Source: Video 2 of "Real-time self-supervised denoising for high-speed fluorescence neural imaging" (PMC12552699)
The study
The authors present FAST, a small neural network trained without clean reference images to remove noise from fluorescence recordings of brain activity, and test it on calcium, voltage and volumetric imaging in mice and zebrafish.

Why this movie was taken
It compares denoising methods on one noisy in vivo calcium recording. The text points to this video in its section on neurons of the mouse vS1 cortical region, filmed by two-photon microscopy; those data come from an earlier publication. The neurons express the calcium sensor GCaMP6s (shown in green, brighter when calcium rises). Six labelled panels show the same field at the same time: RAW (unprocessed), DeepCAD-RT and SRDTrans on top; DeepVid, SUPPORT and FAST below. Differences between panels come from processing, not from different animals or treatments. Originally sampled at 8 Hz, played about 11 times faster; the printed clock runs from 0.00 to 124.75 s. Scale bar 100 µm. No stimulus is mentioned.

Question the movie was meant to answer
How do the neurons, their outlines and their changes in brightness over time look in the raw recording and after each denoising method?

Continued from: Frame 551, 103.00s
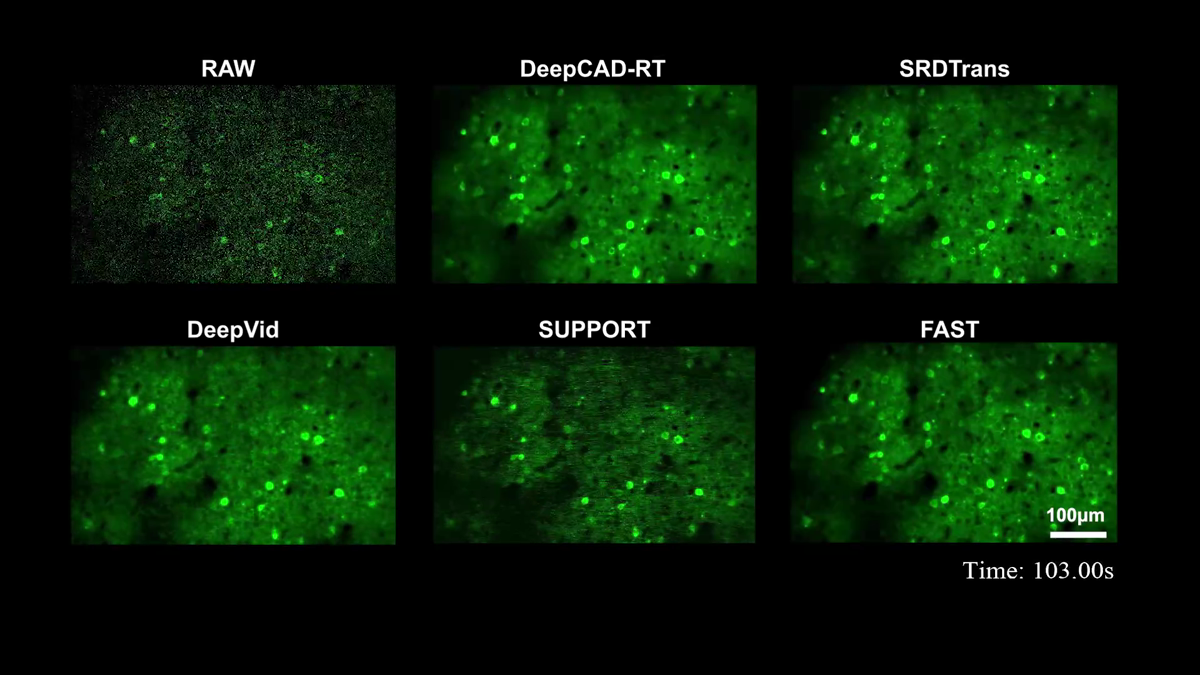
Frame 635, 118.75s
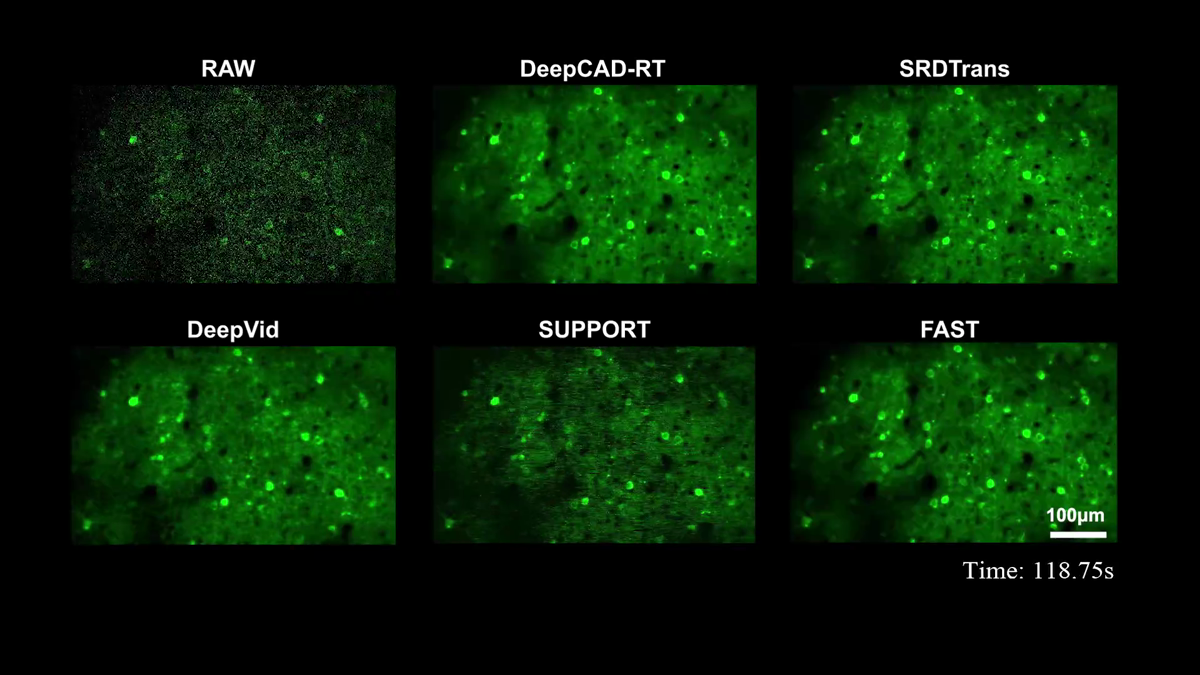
Shared input continues to wax and wane while firing circulates among small groups of neurons. Right-hand neuropil GCaMP6s stays high at 105.6 s as the mid-right pair fades and a neuron to the right of the upper-middle cell fires strongly with a short process; neuropil then falls by 108.25 s, when that neuron is faint again. Neuropil recovers by 110.9 s, as top-edge and upper-right somata and a lower-middle pair brighten, dips at 113.5 s, and rises around the mid-right pair by 115–116 s. The lower-right soma fires repeatedly across these swings, strongest in RAW near 109 s, and bright again at 118 s after an almost complete fall.

The mid-right pair shows how independent neighbours can be. The right-hand cell is bright alone at 108.25 s; it leads again near 115 s, and both are bright at 116.1 s, the left one with an upward process, probably a dendrite; by 118.75 s mainly the left one remains. Light spilling between them cannot explain this alternation, so each probably gets some input of its own.

RAW supports the 105.6 s and 116.1 s bursts, and the upper-left and lower-right somata at 118.75 s. FAST keeps the upper-left cell bright and blunts the top-edge cell's RAW dips.

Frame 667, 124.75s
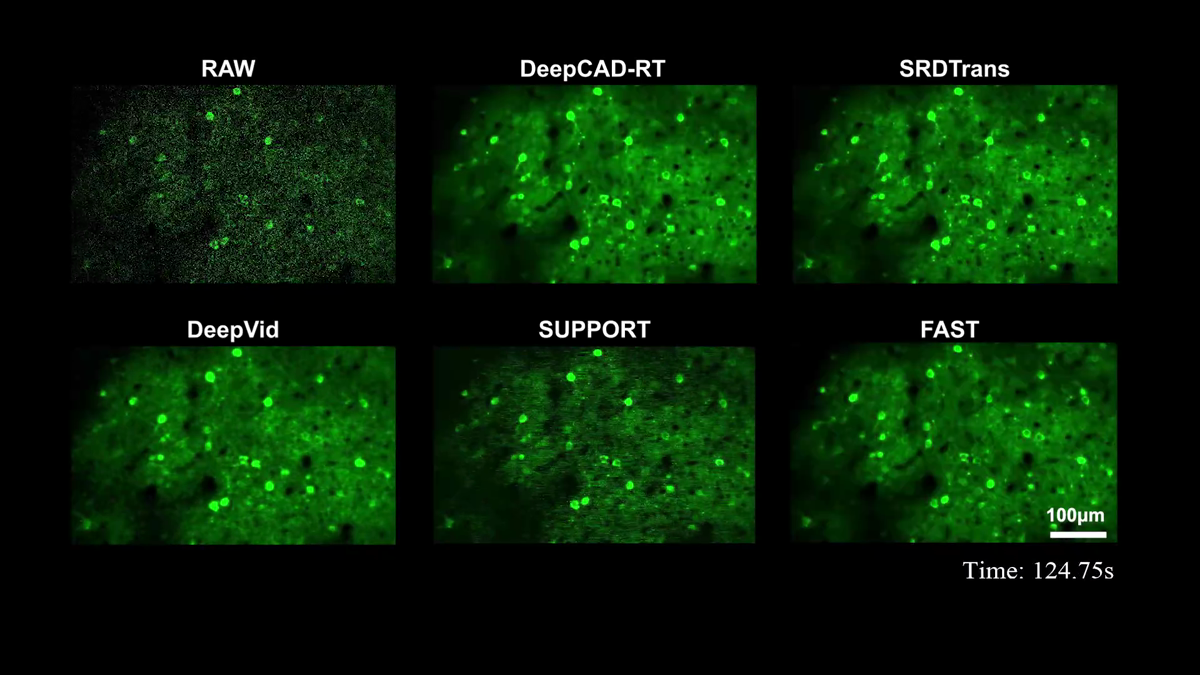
Another shared-input episode rises and ebbs as the recording ends, and the ensemble turns over once more. By 119.9 s the long-process neuron and its process brighten, together with a soma to the right of the upper-middle cell, before the neuropil has changed much, so this first recruitment is probably cell-specific. The vessel-side soma then joins its companion below the large dark vessel by about 120.6 s, while the upper-left and lower-right neurons lose calcium. By 121.75 s the top-edge cell, the upper-middle soma beside the upper vessel, the irregular mid-field cell and its filled neighbour are bright. Right-hand neuropil GCaMP6s climbs with them, peaking near 122.5 s with little change in the upper-left patch; the mid-right neuron peaks near 122.9 s, then fades.

Neuropil dims by about 124 s, yet many of these somata remain bright to the end, so renewed spiking probably outlasts the common drive. The long-process neuron dims and recovers, implying a second burst.

RAW supports the vessel-side pair, upper somata and mid-field cells. FAST keeps the upper-left neuron too bright and lets the vessel-side soma fade too far. Throughout, shared waves overlay cell-specific firing, with no stimulus mentioned to explain them.

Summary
Neurons in mouse vS1 fire in changing groups, on top of shared activity that rises and falls every few seconds. Spiking admits calcium, which brightens GCaMP6s; clearance and slow sensor decay then dim it over about a second or longer. Neuropil pools many dendrites and axons, so its surges near 5, 10–11, 19, 30, 37, 40, 44, 53, 61, 74, 84, 92, 106, 118 and 122 s probably mark common synaptic input, though out-of-focus cells may contribute. More somata are active when neuropil is bright (correlation about 0.8 in RAW), yet different surges recruit different sets. The mid-right neuron fired from about 17.6 s, peaked near 31.5 s and sank in steps to near rest by 47 s, as expected if spiking slowed and then stopped. Around 48 s a cell below the upper-right neuron began a rise that took about 1.5 s in RAW, probably several spikes. The network quietened near 47, 66 and 101 s, then restarted each time. At 124.75 s the upper-middle, top-edge and vessel-side somata were bright. No stimulus is mentioned, so the drive could be spontaneous or linked to unrecorded behaviour.

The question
The movie answers it partly. RAW shows the brightest somata and their on-off changes but few outlines; its neuropil looks like noise, yet averaged over many pixels it carries the same swings as the other panels except FAST. DeepCAD-RT and SRDTrans show rings, processes and neuropil surges clearly and place onsets within about 0.2 s of RAW, but their brightest cells reach full display brightness, which hides later ups and downs. DeepVid is smoother and starts transients about 0.6 s early; SUPPORT keeps timing but leaves streaked noise. FAST gives clean outlines but blurs time: over 22 isolated events its rise came about 1.1 s before RAW's, as at 48.25 s, where the new ring is already drawn at 47.1 s. It also flattens neuropil changes to a few per cent and keeps the upper-left neuron bright through most RAW dips. Without a clean reference, RAW can check only strong signals, and display scaling or compression may affect contrast.

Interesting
First, upper-left and right-hand neuropil often move together but sometimes separate. Near 5 s the rise is larger on the right (about 20% against 8%), near 11 s far larger in the upper left (about 50% against 17%), and at 70–72 s the upper left stays high while the right dips. They may receive partly different inputs, perhaps from different whisker columns. I am fairly sure of the separation, since RAW shows it, but unsure of its cause. Mapping columns by single-whisker stimulation, while filming whisking and pupil, would test this.

Second, the adjacent mid-right neurons alternate (right one at 108.25 s, both at 116.1 s, mainly the left at 118.75 s). They may have different inputs or thresholds. I am fairly sure they differ, because RAW agrees; a cause needs paired recording or targeted holographic stimulation with neuropil-corrected traces.

Third, the long-process neuron's soma stays bright as its process dims (72.6–77.1 s). In RAW the process is faint but peaks near 71.6 s and is lost by about 76.8 s, while the soma keeps roughly two-thirds of its rise. Faster dendritic clearance or less dendritic input could explain this. Confidence in the mismatch is moderate and in its cause low. Faster, brighter imaging with patch-clamp recording, plus a calcium-insensitive marker to exclude focus shifts, would help.

